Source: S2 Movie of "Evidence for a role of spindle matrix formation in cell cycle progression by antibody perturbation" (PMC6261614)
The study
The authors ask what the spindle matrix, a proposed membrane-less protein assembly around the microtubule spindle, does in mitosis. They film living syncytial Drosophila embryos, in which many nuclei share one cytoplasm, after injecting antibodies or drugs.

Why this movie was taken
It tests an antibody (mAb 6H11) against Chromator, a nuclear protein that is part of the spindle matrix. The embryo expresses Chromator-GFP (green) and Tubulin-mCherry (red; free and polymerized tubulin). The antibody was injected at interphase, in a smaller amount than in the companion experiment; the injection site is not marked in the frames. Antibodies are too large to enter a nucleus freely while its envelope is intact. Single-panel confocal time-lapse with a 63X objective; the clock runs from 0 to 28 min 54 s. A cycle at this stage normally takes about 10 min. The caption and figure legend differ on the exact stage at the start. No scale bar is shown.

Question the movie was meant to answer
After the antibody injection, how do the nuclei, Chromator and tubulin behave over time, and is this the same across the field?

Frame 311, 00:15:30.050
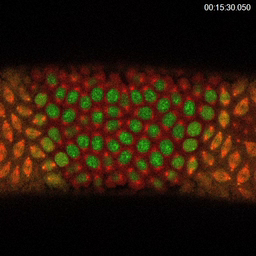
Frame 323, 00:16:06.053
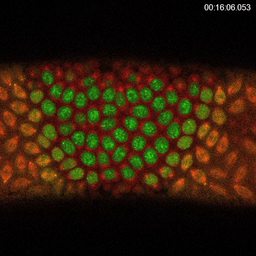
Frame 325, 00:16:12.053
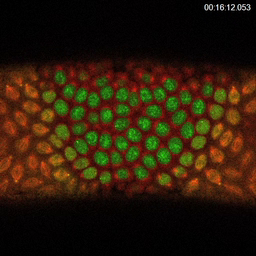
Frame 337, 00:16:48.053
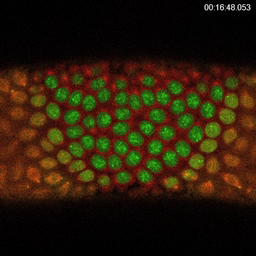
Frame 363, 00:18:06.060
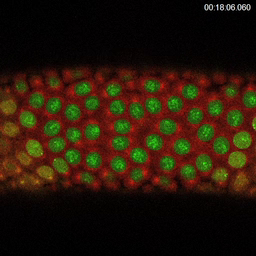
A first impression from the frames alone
Mitotic front slows, stops and partly reverses, leaving three fates in one cytoplasm. Seen: tubulin enters nuclei at the ends first (about 13:12). Entry then moves inward about one nucleus at a time, gains little after about 16:12, and is reversed in border nuclei by about 19:00. Outer nuclei form spindles, border nuclei take up diffuse tubulin and stay round, and central nuclei never open. Known: mitosis in fly syncytia often spreads as waves, but normally sweeps through every nucleus. Inference: the front is pinned rather than merely late, as if the centre has a local threshold or inhibitor. Antibody carried into daughter nuclei when envelopes re-formed is a plausible cause, because the first mitosis succeeded everywhere in focus. The arrest before envelope opening would place Chromator, or the bound antibody, upstream of mitotic entry as well as in the spindle.

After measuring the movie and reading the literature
Edge nuclei fill, then partly empty, beside block
In a fly embryo given a small dose of an antibody against Chromator, the second mitosis moves in from both ends and stops at a central block, and a few nuclei at its edge let some tubulin in, stay round, and then lose part of it.

The three zones are real, but the reversal is weaker than the first reader wrote, and its cause is untested: antibody dose, Cdk1 and envelope barrier were never imaged.

I tracked nuclei and measured tubulin inside against outside. The second mitosis starts at both ends near 13:12 and moves inward in order of position (rho 0.93, n=13; -0.78, n=11). Nearly all in-focus entries are over by about 15:30. All 22 in-focus central nuclei that failed to enter stayed closed. At the first mitosis, 27 of 27 tracked nuclei opened within 18 file frames, under a minute, and the GST-antibody control has no closed zone.

Nuclei that enter later fill less (rho -0.82, -0.77). At the edge, seven round nuclei reached only 0.84-1.3. Five could be followed, and 5 of 5 then fell by 19:12. However, the closed nuclei also fell, from about 0.51 to 0.41, as the cytoplasm changed. Counted as excess over the centre, the loss is about a quarter to a third by 19:12 and about half by frame 437 to 508 in the two or three still followed. One stayed above its baseline, and one spindle-side neighbour did not empty. The fair statement is partial, slow loss in a handful of nuclei. It begins about when adjacent spindles fade by eye; the link is inferred.

In the Ran movie S11 a front from the right also stops, and 2 of 3 followed edge nuclei lose tubulin after the same correction. In S4 a few corner nuclei fill and darken, by eye.

The core finding is the authors' own: Fig 1C and text describe a block confined by limited diffusion, and Fig 2A's legend proposes antibody retained in daughter nuclei. I found no mention of the graded edge or of tubulin loss, though Fig 1C, mirrored, shows the edge nuclei.

The simplest reading is an antibody gradient around a threshold for envelope opening. A stalling wave would look alike. Central chromosomes are read by the authors as condensed, so a 'pinned front' and Chromator 'upstream of mitotic entry' go beyond the data; antibody cross-linking remains possible.

Different fates in one syncytium after local inhibition are known from pole-injected cyclin RNAi (PMC7608951), and waves from the poles are standard (PMC3813724). What is left as new is small: ordered, shallow filling at the edge and its partial loss. Labelled 6H11 with injected dextran would test it.

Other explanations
1. A travelling wave that stalls because blocked nuclei no longer feed it (about 15%). For: sequential entry, slowing, entry from both ends. Against/neutral: a dose-delay gradient gives the same apparent front; no Cdk1 sensor. Untested.
2. Normal mitotic wave caught late (<3%). Against: 22 of 22 central nuclei still closed about 13 min after entries stop; first mitosis 27 of 27 open with no x trend.
3. Non-specific effect of injection or ascites (about 8%). Against: GST antibody in S3 gives no closed zone; S11 and S4 repeat. For: S3 is another line; injection site unmarked; no IgG in this line.
4. Optical, focus or colour artefact for the three zones (<3%). Against: closed nuclei are bright green and dark red; S11 has separate red panels. Focus explains only lower-edge late events.
5. For the reversal alone: apparent loss from a rising cytoplasmic tubulin denominator (about 30%). For: closed nuclei fall by the same proportion to 19:12. Against: excess over closed nuclei keeps shrinking to frame 508 in 2 of 2 followed, and S11 nuclei visibly darken.
6. For the reversal alone: loss of a tubulin-binding Chromator state rather than envelope resealing (about 15%). For: no diffusion marker.

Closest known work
Nearest: PMC6261614 (source, opened): same movie and local block with surrounding mitosis. What is left as new: ordered, shallower entry toward the block and a few round edge nuclei that fill and partly empty.
PMC7608951 (opened, passages): reports earlier work in which mitotic-cyclin RNAi at one pole gave embryos with zones arrested in cycles 12 to 14. Same: local inhibitor, several fates in one syncytium. Differs: cyclin knockdown; no partly filled edge nuclei in passages read.
PMC3813724 (opened, passages): wavefronts moving in from near the poles, with nuclear displacements. Same: fronts and flow. Differs: unperturbed embryos; no stall in passages read.
Abstracts only, not opened: PMC11962124 (PLK1-inhibited mammalian cells delayed in a prophase-like low-Cdk1 state), PMC8823707 (barrier lost early in prophase), PMC4331435 (ER in arrested fly embryos).

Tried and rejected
- Against my reading: the closed nuclei's red ratio falls about 20% from frame 337 to 385, matching the border fall in proportion; only excess over centre and later frames support true loss. Track 39 stays above baseline, 16 does not empty, 47 and 54 fell little by 385, tracks 10 and 21 could not be followed, and 1 of 3 S11 border nuclei shows no corrected loss. One more S11 track (x=131) rises again late.
- The border class was set after seeing the data (peak 0.84-1.3, round).
- First S11 pass (wide core, 0.9 threshold) failed because red rims lift the baseline; redone with a smaller core.
- Threshold 0.75 in the first mitosis gave early false entries from asters (frame 21); 1.0 used in a check.
- Lower-edge late entries (frames 359-409) and dim tracks 34, 11 rejected as out of focus; track 54 late values may be an identity switch.
- Boundary position in pixels rejected after frame 320 (flow).
- Background green timed mitotic exit only weakly; spindle fading judged by eye.
- Searches on stalled waves, reversible prophase leakiness and local injection found no match; limited to open titles and abstracts.

